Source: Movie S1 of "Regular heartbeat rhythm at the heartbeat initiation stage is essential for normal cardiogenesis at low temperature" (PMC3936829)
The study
The authors raise medaka (Oryzias latipes) embryos of different strains at 15°C or about 26°C and use high-speed imaging to examine heartbeat, contraction of the heart and blood flow.

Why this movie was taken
It is the control recording, a frontal view of an embryo of the inbred Hd-rR strain at developmental stage 34. Controls were incubated at 26°C; the caption also mentions low-temperature-treated embryos, so the incubation is not fully certain. Embryos were held in the chorion in 2.5% methylcellulose and filmed through a stereomicroscope with a high-speed camera. Single panel, no fluorescent marker described. The heart includes an atrium, a ventricle and an atrioventricular canal between them, and lies between yolk and embryo, but nothing is labelled in the frames. Recorded at 300 frames/s; the file has 1019 frames. The recording temperature of this clip is not stated. No clock or scale bar.

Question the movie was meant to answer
How do the parts of the heart move during a beat, and how does blood move through them?

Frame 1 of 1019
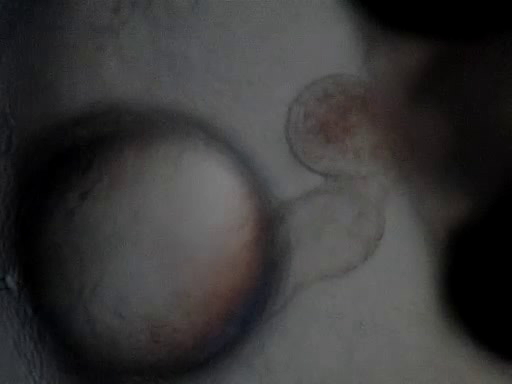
The embryo's heart is a two-chambered pump suspended between yolk and head, here beside the large rounded body at the yolk, probably its oil droplet, with the dark eyes opposite. I take the thin-walled, pale chamber tethered toward the yolk to be the atrium, because in fish it receives venous blood returning over the yolk through the sinus venosus. The rounder chamber against the head is then probably the ventricle, which ejects toward the outflow tract and gills. The narrow waist between them would be the atrioventricular canal.

In the fish heart, a pacemaker at the venous end starts each beat, excitation crosses the atrium, slows at the canal and then spreads through the ventricle. That delay lets the atrium fill the ventricle before it contracts, while the canal limits backflow. High-speed recording can test this order in the control embryo, with haemoglobin in the red cells serving as a natural flow tracer.

At this moment the presumed ventricle is rounded and holds a dense pool of red cells, whereas the presumed atrium holds few visible ones. This fits a relaxed, filled ventricle late in diastole, just before ejection. The atrium is still broad, though, so its phase is unclear, and one frame cannot show which way the blood is moving.

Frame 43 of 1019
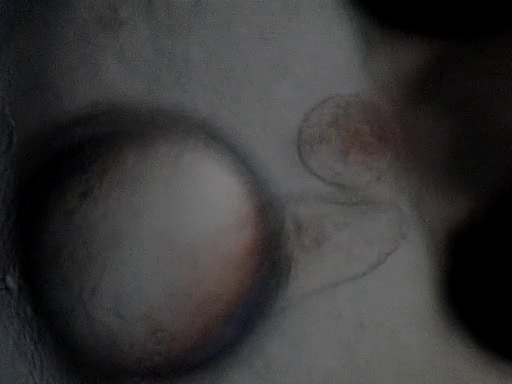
The heart has moved into ventricular systole while the atrium refills, so the two chambers are out of phase, as expected from conduction delay at the canal. The atrium lengthens toward the head first, its wall beside the ventricle flattening. The ventricle then becomes modestly smaller, its free wall drawing toward the head and its red-cell pool shifting the same way. This fits the start of ejection into the outflow tract, which is hidden against the head.

Late in the interval, a small cluster of red cells appears at the yolk end of the atrium and moves slightly inward. Its entry supports the chamber identities and shows venous return. Atrial relaxation probably draws this blood in, perhaps helped by the contracting ventricle pulling on the canal. No red cells visibly spill back from ventricle to atrium, consistent with a closed canal. The atrium, ambiguous in the first note, was therefore probably near the end of its emptying or just beginning to relax.

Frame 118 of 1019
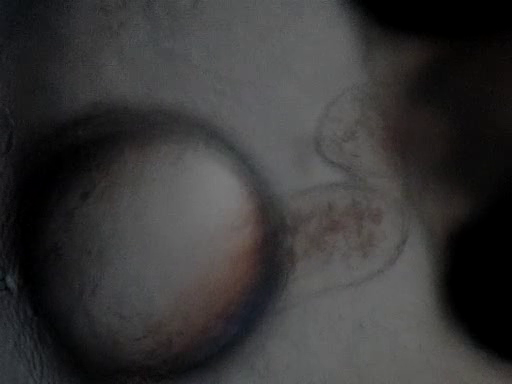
The ventricle completes most of its ejection while the atrium fills with venous blood, so one chamber's systole overlaps the other's diastole. The ventricular free wall draws in toward the head mainly during the first half of the interval, as its dense red-cell pool thins from the yolk-facing side, leaving a small, pale chamber. Its cells have probably gone into the hidden outflow tract, since none visibly return across the canal.

In the atrium, the red-cell front advances quickly from the yolk end at first. It then slows short of the canal while more cells pack in behind it and the stream widens. Meanwhile the flattened wall beside the ventricle bows outward and the head end rounds, as expected of relaxed muscle stretched by inflow. Red cells accumulate at a fairly steady rate both during and after the main ventricular shortening, then start to pack in faster near the close, when the ventricle has almost stopped. A pull on the canal may help the early advance, but it cannot explain this later inflow, so venous pressure and atrial relaxation are probably at least as important.

A clear margin persists between red cells and atrial wall, probably plasma, perhaps with cardiac jelly. No atrial contraction is visible yet.

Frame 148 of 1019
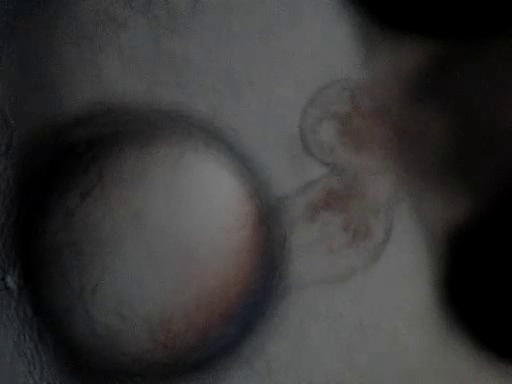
The heart switches from atrial filling to atrial systole, and the ventricle begins to refill. For most of the interval the atrium packs with red cells about twice as fast as it did during ventricular ejection, although the ventricle is small, pale and no longer shortening. This late surge therefore needs a push from the venous side or from the atrial inlet itself. Contraction of the sinus venosus would fit, since it helps fill the atrium in at least some fishes, although zebrafish have little muscle there (PMC5532247), and the sinus is hidden here.

The atrial pool then pulls away from the yolk end, compacts into a rounded mass and thins rapidly as its remaining cells gather partly toward the canal. That order fits a contraction starting near the venous inlet, as expected from a pacemaker there, although the electrical wave itself is not seen.

As the atrium empties, the ventricular free wall bulges yolkward, red cells reappear on its head side and a faint red trace spans the canal region between the two pools. Atrial loss matched in time by ventricular gain favours flow through the canal, though the hidden outflow end leaves some backflow possible.

The red-cell pool shrinks more than the atrial outline. Cardiac jelly between muscle and endocardium could explain this, letting modest muscle shortening squeeze the lumen strongly, but cell-free plasma could look similar.

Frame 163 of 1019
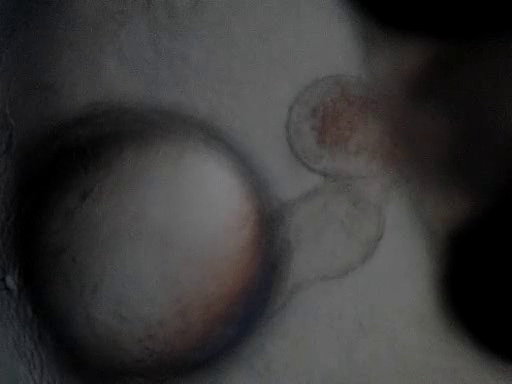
The atrium completes its systole and the ventricle fills, bringing the heart close to its state in the first note. The remaining atrial red cells thin fastest at first, from two clusters to scattered cells, until almost none remain. Meanwhile the ventricular pool grows denser and spreads from the head side toward the free wall, which bows yolkward as the chamber rounds. This paired loss and gain strengthens the case for forward flow through the canal, although the canal opening itself is not resolved. The ventricular muscle is probably still relaxed and being stretched by atrial ejection, since no inward movement has begun.

The atrial wall draws in only modestly, its side away from the ventricle becoming slightly puckered, yet the chamber loses nearly all its red cells. Retained plasma should still carry some cells, so thick cardiac jelly around a collapsed lumen now seems likelier, though unseen narrowing in depth could contribute. In the ventricle, the clear rim around the pool may be muscle wall, jelly or plasma.

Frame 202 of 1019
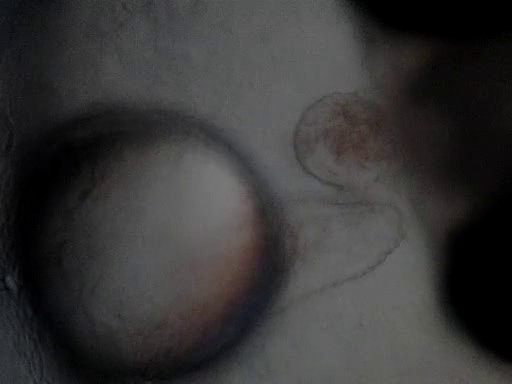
The heart begins a second beat, with the atrium relaxing and the ventricle entering systole in the same order as before. The ventricle at first stays full, its free wall barely moving, while its side away from the atrium already shifts toward the atrium. The atrium, still almost free of red cells, lengthens toward the head and its wall beside the ventricle flattens. Only afterwards does the ventricular free wall draw in, slightly shrinking the chamber as its red-cell pool shifts headward.

The atrium therefore changes shape before red cells visibly enter, so their inflow cannot be what stretches it at first. Relaxing atrial muscle is probably being pulled and pressed by the adjoining ventricle as it starts to tense and turn, although unseen plasma could contribute. Faint red cells appear at the yolk end only at the close, consistent with suction on venous blood. No visible return from the ventricle suggests a closed canal. The repeated sequence supports regular atrioventricular coupling, though two beats cannot establish rhythm.

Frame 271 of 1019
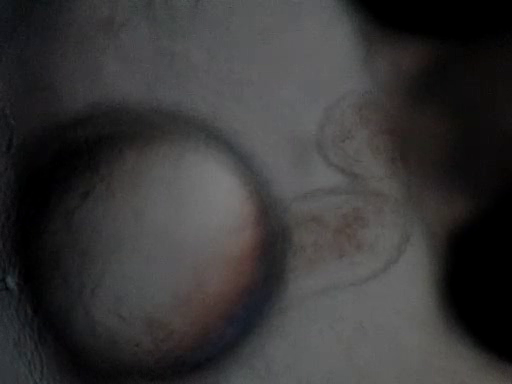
The ventricle carries its second ejection close to completion as the atrium fills, repeating the first beat's reciprocal exchange. The ventricular red-cell pool first shifts headward, then thins sharply. The free wall draws in fastest early and creeps afterwards, leaving a small chamber with scattered residual cells. Curved strands among them may be folded endocardium or early trabeculae.

In the atrium, venous red cells advance quickly from the yolk end while the ventricle shortens most. Later the stream slows, broadens and moves its denser part toward the canal, as the wall beside the ventricle changes from flat to outwardly bowed. Filling thus outlasts the main ventricular shortening, so a pull on the canal could explain only part of it; venous pressure and atrial relaxation probably sustain the rest.

A few cells lie near the canal ahead of the main pool. They are probably the stream's leading edge, though a slight leak from the ventricle cannot be excluded. Clear atrial contraction has not begun.

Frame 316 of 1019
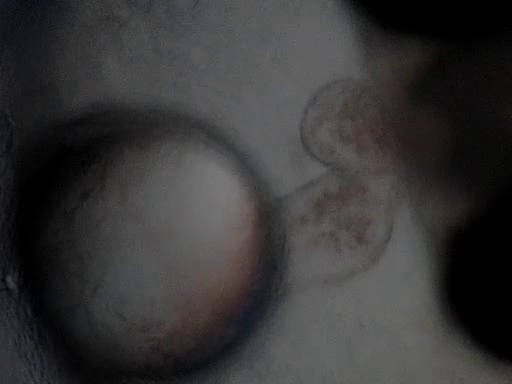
The atrium ends its fill with a rapid surge and then contracts, abruptly refilling the ventricle in the second atrial systole. Red cells pack the atrium faster over roughly 25 to 30 movie frames than they did during ventricular ejection, while the ventricle stays small and pale. With little ventricular movement left to pull on the canal, the push probably comes from the venous side: from venous pressure, from a contracting sinus venosus hidden at the yolk, or from the atrial inlet beginning to squeeze blood inward.

The atrial head end draws back, then the pool leaves the yolk end and compacts while the ventricular free wall has barely moved. Only afterwards does the atrial pool break into clusters, as the ventricle swells yolkward and regains red cells. Contraction may briefly gather blood before the canal yields. No red cells visibly return toward the yolk, which fits an inlet squeezed early.

The ventricle gains almost nothing until the atrium contracts, so atrial systole appears to supply most of its visible filling. This contrasts with the earlier tubular chick heart, where atrial contraction is reported to supply under a tenth (PMC6463132). A similar stage came roughly 170 movie frames earlier, supporting repeated atrioventricular coupling.

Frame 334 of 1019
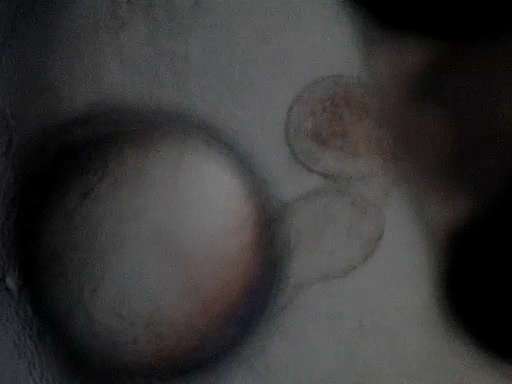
The atrium finishes its second systole and the relaxed ventricle fills, returning the heart to the state it reached one beat earlier. The atrium loses its red cells in a fast first phase: two clusters thin, the last visible cells lie toward its head end and canal side, and then almost none remain. This yolk-to-canal clearing supports a squeeze that starts near the venous inlet, and no cells visibly return to the yolk.

The ventricular free wall bows yolkward throughout, quickly while the atrium empties and then slowing almost to a stop, as the red-cell pool becomes denser and spreads toward it. The slight swelling after the atrium looks empty probably reflects the last plasma or cells arriving from the canal, or the wall still settling as it relaxes.

The atrial wall away from the ventricle draws in and puckers, again far less than the loss of blood suggests, so a jelly-lined lumen squeezed nearly shut remains likely. Ventricular systole has not visibly begun.

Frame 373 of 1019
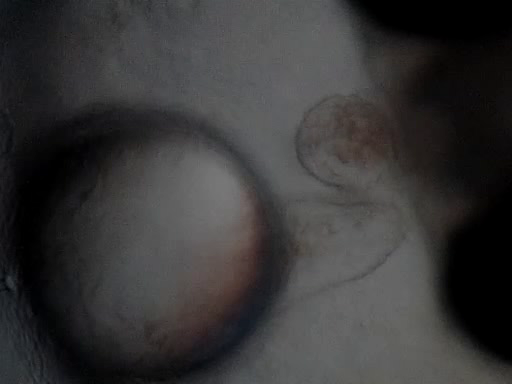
The heart starts a third beat in the same order: the atrium relaxes while the ventricle passes from a full, almost stationary state into ejection. At first the ventricular free wall holds its position, but the side away from the atrium shifts toward it and the atrial wall facing the ventricle flattens. The still nearly empty atrium then lengthens toward the head. This again puts the shape change before visible filling, supporting mechanical coupling between the chambers as well as muscle relaxation.

Only later does the ventricular free wall draw in, while the red-cell pool pulls away from it toward the head and becomes patchier. The wider pale rim left behind probably combines thickening muscle with jelly or cell-free plasma. Red cells enter the atrium from the yolk end last, with none visibly returning through the canal.

This stage recurs about 170 movie frames after its predecessor, close to the previous spacing. That strengthens the case for a steady pacemaker with every atrial beat conducted, at least over these cycles.

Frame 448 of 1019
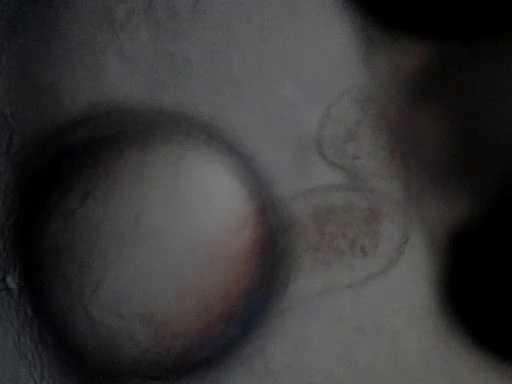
The ventricle carries out its third ejection while the relaxed atrium refills, repeating the reciprocal exchange. Ventricular red cells retreat headward and thin mostly in the first half, as the free wall draws in fastest. Later shortening is slight, leaving a small, pale chamber with a few residual cells.

Venous red cells enter the atrium as a cluster at the yolk end, then quickly send a narrow front along the ventricle-facing side toward the canal. Only later does the stream broaden into a packed block, while that wall arches outward and the head end rounds. Red cells accumulate faster during strong ventricular shortening than just after it, but inflow outlasts it.

Even the packed block stops short of the head end and far wall. Moving cells should mix into a free plasma layer, so a persistent clear rim favours cardiac jelly, although flow could also keep cells central.

A faint reddish streak appears at the canal about midway through shortening and stays there for roughly 30 movie frames. It does not spread into the atrium as a jet of regurgitated blood should, so trapped cells or blood behind the heart seem likelier than a leak, though complete closure remains unproven.

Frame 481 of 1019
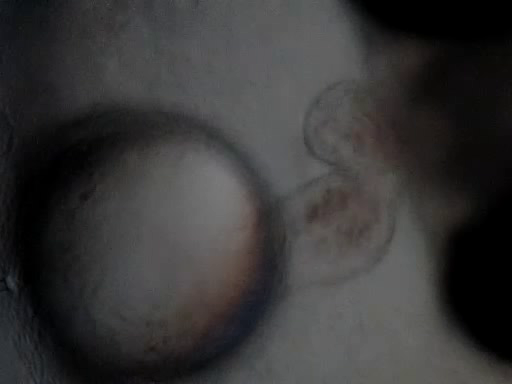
The atrium completes its third fill and then contracts, again reversing the flow of volume between the chambers. Venous red cells first pack in from the yolk end about twice as fast as during the preceding ejection, while the ventricle stays small and pale, so this late surge again cannot come from ventricular pull. The atrial pool then detaches from the yolk end and becomes denser, clearing first on the side away from the ventricle. The ventricle swells yolkward only at the close, when red cells reappear on its head side and the atrial pool breaks into thinning clusters.

This sequence fits contraction spreading from the venous inlet, gathering blood before much crosses the canal. No cells visibly return to the yolk.

As the atrial outline rounds and shrinks slightly, the clear gap around its pool widens at the yolk end. Cardiac jelly should keep its volume and thicken as the muscle shortens, so this fits a jelly-lined lumen being squeezed, though cell-free plasma remains possible.

Atrial systole recurs about 165 movie frames after the last, close to earlier spacing and consistent with steady pacing.

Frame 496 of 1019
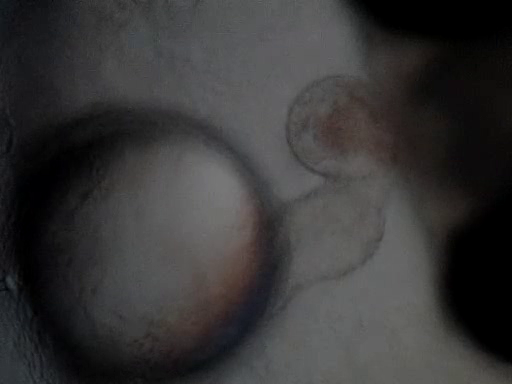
The atrium completes its third systole and fills the relaxed ventricle. Atrial red cells first compact beside the ventricle, then break into a few clusters. The last faint cells lie close to the canal before the chamber clears, and a faint red trace spans the canal as the ventricle reddens, giving the best view yet of blood converging on the canal, though its opening remains unresolved. No cells visibly return to the yolk.

The ventricular free wall bows yolkward fastest while the atrium is losing most of its cells, then slows almost to a stop as the red-cell pool becomes denser. This coupling fits passive stretching by atrial ejection; ventricular systole has not visibly begun.

Atrial emptying takes only about a tenth of the roughly 166-frame cycle, whereas filling occupies more than half. In each beat so far, about two fifths of the atrial red-cell signal arrived in the last 25 frames or so before contraction. The atrium probably acts as a reservoir that collects venous flow slowly, takes a late surge and then delivers it all in one brief push.

The speckled rim around the ventricular pool persists even when full, so wall, jelly or early trabeculae now seem likelier than a simple plasma layer.

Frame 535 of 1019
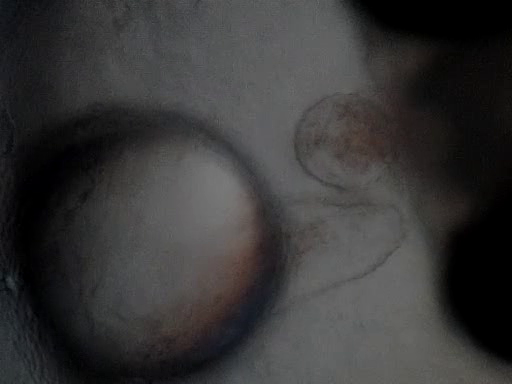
The heart begins its fourth recorded beat: the emptied atrium relaxes while the ventricle passes from full to early ejection. At first the ventricular free wall barely moves. The whole ventricle then shifts toward the atrium, whose facing wall goes from arched to flat. This displacement is larger than the ventricle's shrinkage, so the muscle is probably building tension and turning the chamber before much blood leaves. The free wall draws in only late, as the compact red-cell pool becomes patchier.

Still nearly free of red cells, the atrium lengthens toward the head and broadens at its yolk end, and its wall away from the ventricle straightens. Relaxation probably reopens the venous inlet while the moving ventricle stretches the chamber. Red cells then appear faintly at that end and gather into a small cluster, consistent with suction. None visibly cross back from the ventricle.

This stage follows its predecessor by about 165 movie frames, near earlier spacings, so atrioventricular coupling still appears regular.

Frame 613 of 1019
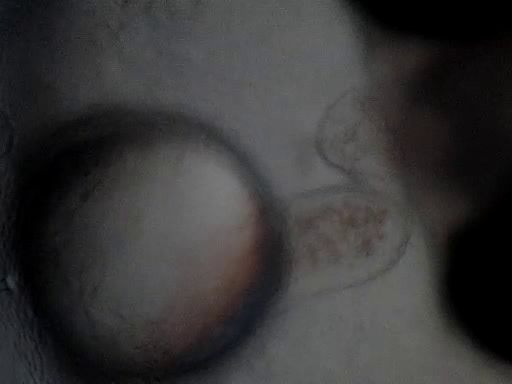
The ventricle completes most of its fourth ejection while the relaxed atrium takes in venous blood. The free wall draws toward the head fastest at first, completes nearly all its travel by about halfway through the interval, then barely creeps, and the red-cell pool retreats headward and thins. A few small dark clumps and curved strands stay near the free wall where similar marks lay in earlier beats, so early trabeculae or folded endocardium, perhaps holding a few cells, seem likelier than loose blood.

In the atrium, the venous front advances steadily toward the canal and head end while the ventricle shortens, then slows as cells pack behind it. The ventricle-facing wall arches into space the shrinking ventricle vacates, and the head end rounds. Besides pulling on the canal, ejection may lower pressure in the shared pericardial space and so help the atrium expand; venous pressure probably sustains the late filling.

Red cells still stop short of the atrial wall, again favouring a jelly layer. No return from the ventricle is visible, and atrial contraction has not begun. This stage recurs about 165 movie frames after its predecessor, consistent with steady pacing.

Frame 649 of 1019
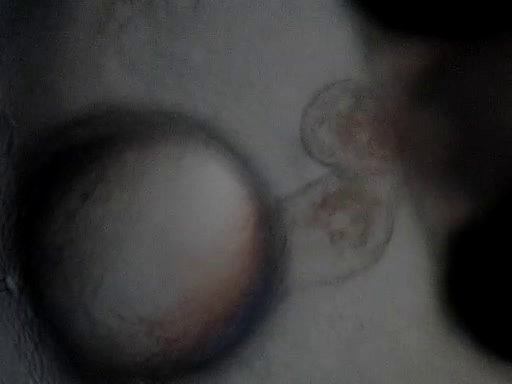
The atrium takes a rapid late surge of red cells, then contracts and drives its fourth recorded filling of the ventricle. Venous red cells pack toward the yolk end for more than half the interval, faster than at any earlier point of this fill, while the ventricle stays small and pale. Filling is therefore quickest when the ventricle is not shortening, as in earlier beats. The atrial head end draws back as packing finishes, and the pool leaves the yolk end and compacts. It quickly breaks into a thinning arc around a paler centre as the ventricle swells yolkward.

Red cells extend from the atrium's head-side corner toward the canal, and a faint patch appears in the ventricle, while the pool still nearly reaches the yolk end and the ventricular free wall has barely moved. Some blood therefore probably crosses early, which weakens my earlier suggestion that blood gathers before the canal yields. The relaxed ventricle may accept this first volume with little visible stretch, although some of the faint signal could be blood behind the heart. No cells visibly return to the yolk.

The stage recurs about 168 movie frames after its predecessor, consistent with steady pacing.

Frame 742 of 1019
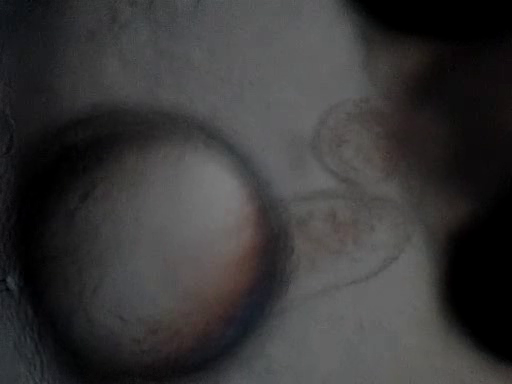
The heart finishes its fourth atrial systole, pauses with the ventricle full, and then carries the next ejection well along while the atrium refills. Atrial red cells clear quickly until barely one small dark fleck remains, as the ventricle rounds out with a dense pool. For roughly 25 movie frames the ventricular free wall hardly moves, although the atrium lengthens and its facing wall flattens. This pause probably combines conduction delay at the canal with early tension building.

Faint cells then appear at the atrial yolk end as the ventricle begins shrinking. They form a narrow diagonal stream toward the canal, then a broader pool, while the ventricle draws headward and pales. The first inflow thus again begins with ejection, and no clear return through the canal is visible.

The heart's movement advances smoothly, without the stalls that repeated images would produce. At 300 frames/s, the 166-frame cycle lasts about 0.55 s, or 108 beats per minute. That is plausible for a medaka embryo: anaesthetized embryos kept near 26 to 28°C averaged 93 beats per minute at 5 to 6 days (PMC11346936).

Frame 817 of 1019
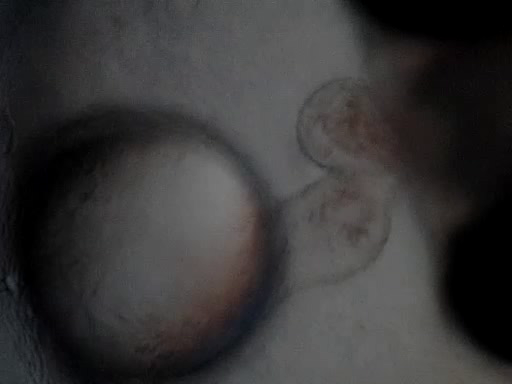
The ventricle finishes its last shortening, the atrium continues to fill, and then a fifth recorded atrial systole rapidly reloads the ventricle. While the ventricle shrinks only slightly further and loses most of its remaining red cells, venous blood spreads toward the atrial head end. In the last 25 movie frames or so before contraction it packs from the yolk end more than twice as fast, although the ventricle has stopped shortening. Low-pressure venous inflow probably sustains the slow phase, and an added push at the venous inlet, perhaps from a hidden sinus venosus, could produce the surge.

The atrial head end then draws back and the pool leaves the yolk end as a dense, rounded mass, while the ventricle is still small and pale. This fits contraction starting near the inlet and closing it early. Within about 12 movie frames, the ventricle swells yolkward and gains a dense pool, while the atrial cells thin to a broken arc around a pale centre.

A similar arc appeared one beat earlier, about 168 frames before. Its return suggests that the squeezed lumen folds reproducibly, perhaps with jelly-backed endocardium pressed together centrally, rather than chance clumping of cells.

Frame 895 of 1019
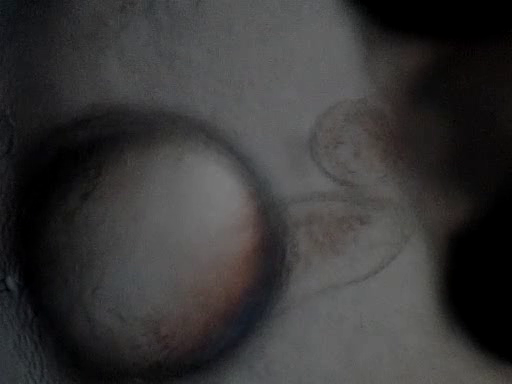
The heart completes its fifth recorded atrial systole, then the ventricle carries out most of its next ejection as the atrium refills. The last atrial red cells clear within about 13 movie frames and the ventricular pool becomes dense. For roughly the next 25 frames the ventricle stays nearly full while it shifts against the atrium, whose facing wall goes from arched to flat. The atrium narrows there as it lengthens toward the head, so this early change could be largely reshaping, needing little inflow.

Red cells then enter from the yolk end, first as a faint cluster and then as a packed stream angled toward the canal, while the ventricle shrinks and pales. None visibly return from it.

The ventricle's visible diameter falls by roughly a sixth, which for a sphere would mean about 40% less volume. Because wall and jelly cannot be expelled, the lumen must lose a larger share, helping explain why the red-cell pool fades so strongly.

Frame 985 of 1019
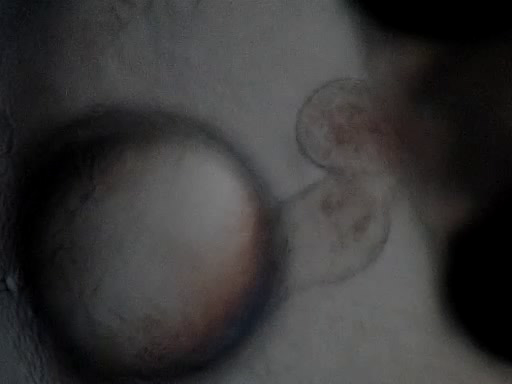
The atrium finishes its fill with another rapid surge and then empties into the ventricle in its sixth recorded systole. Venous red cells spread from the yolk end while the ventricle shrinks further, pales and then hardly moves. From about midway through the interval they pack in at about twice the earlier rate, again with no ventricular shortening to draw them. The atrial head end next draws back and the pool becomes a dense, rounded mass, still with little ventricular gain. Within the final 15 frames that mass thins to two clusters, one beside the canal, as the ventricle swells and regains red cells.

The atrium is tethered at the yolk, so its shortening also draws its head end and the waist at the canal yolkward, leaving the wall between tether and waist straight. Part of the ventricle's yolkward bulge may therefore be displacement, which qualifies my earlier reading of it as filling alone, though its denser red-cell pool shows real filling.

The stage recurs 168 frames after its predecessor, so all six visible atrial beats keep near-constant spacing, each followed by ventricular filling.

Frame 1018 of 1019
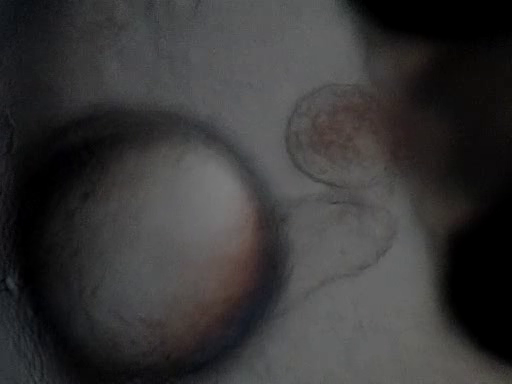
The atrium finishes its sixth systole, and the recording ends with the ventricle full and just before clear ejection. The last atrial red cells thin quickly, with a faint patch beside the canal and a fleck farther back, and are gone within about 11 movie frames. The ventricular pool becomes dense as the free wall bows yolkward, then nearly stops. None visibly return to the yolk.

The atrium then relaxes, still empty of visible red cells: it lengthens toward the head, its facing wall flattens under the ventricle, and the cleft between the chambers deepens headward. The ventricular free wall stays bulged yolkward while the waist recoils, so real filling, rather than displacement alone, probably explains most of that bulge.

The ventricle's side toward the atrium also moves into it without obvious loss of blood, fitting conduction delay and early tension. Across the movie, each chamber's emptying precedes or overlaps the other's filling, as expected from one venous pacemaker and one-to-one conduction, although electrical activity and canal opening were never seen directly.

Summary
The heart works as two pumps in series: the presumed atrium, tethered at the yolk, collects venous blood and loads the presumed ventricle, which ejects toward the head. Chamber identities rest on the path of the red cells. The movie opens with the ventricle full (frame 1). The ventricle then ejects while the relaxed atrium refills from the yolk end, as at frames 202 and 448. Atrial filling outlasts ventricular shortening and takes over half the cycle; its fastest part is a surge in the last 25 movie frames or so before atrial contraction, when the ventricle is no longer shortening. Atrial systole is brief, about 20 movie frames, and refills the ventricle. Six occur, near frames 148, 316, 481, 649, 817 and 985, and the recording ends with the ventricle full again (frame 1018). The movement advances smoothly through the file, so at 300 frames/s the spacing of about 167 frames is 0.56 s, or roughly 108 beats per minute. This regularity fits a venous pacemaker with every atrial beat conducted, although electrical activity was not recorded.

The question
The movie answers this partly. Chamber motion is clear: the atrium contracts, the ventricle swells, stays nearly full for about 25 frames, then shortens headward as the atrium lengthens and refills. Frames 1 and 1018 show the full ventricle with an almost empty atrium; 202 shows early ejection, 448 late ejection with a packed atrium, and 649 atrial systole. Red cells enter at the yolk end, converge on the canal (496, 649) and reappear in the ventricle as a faint red trace spans the canal, with no clear return. The canal opening, any valve action and the outflow tract are not resolved. A streak at the canal before 448 did not spread into the atrium, so a leak is unlikely there but not excluded. Pressures and volumes were not measured.

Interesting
1. The atrium loses nearly all its red cells while its outline shrinks much less, and the remaining cells form a similar arc in successive beats (649, 817). Cardiac jelly may let the endocardium fold and close the lumen, as described for the embryonic heart tube (PMC6463132). Moderately sure. Test: image endocardial and myocardial reporters with a plasma dye, then digest hyaluronan.

2. The atrium lengthens and its ventricle-facing wall flattens before many red cells enter (202, 535, 1018). The ventricle may mechanically reshape the atrium and aid suction. Sure of the order, less of the cause, because atrial relaxation coincides. Test: stop ventricular contraction selectively, for example with a ventricle-specific myosin mutant, and measure atrial shape and inflow.

3. In all six beats about two fifths of the atrial red-cell signal arrives just before atrial contraction, about twice as fast as during ejection, and the ventricle gains almost none until the atrium contracts (481, 649). Ventricular pull cannot drive this surge; sinus venosus contraction or an early squeeze at the atrial inlet might, although zebrafish have little sinus muscle (PMC5532247). Sure of the timing, unsure of the cause. Test: image a muscle calcium reporter and red cells at the venous inlet, and block atrial contraction optogenetically while tracking the surge, canal opening and ventricular volume.

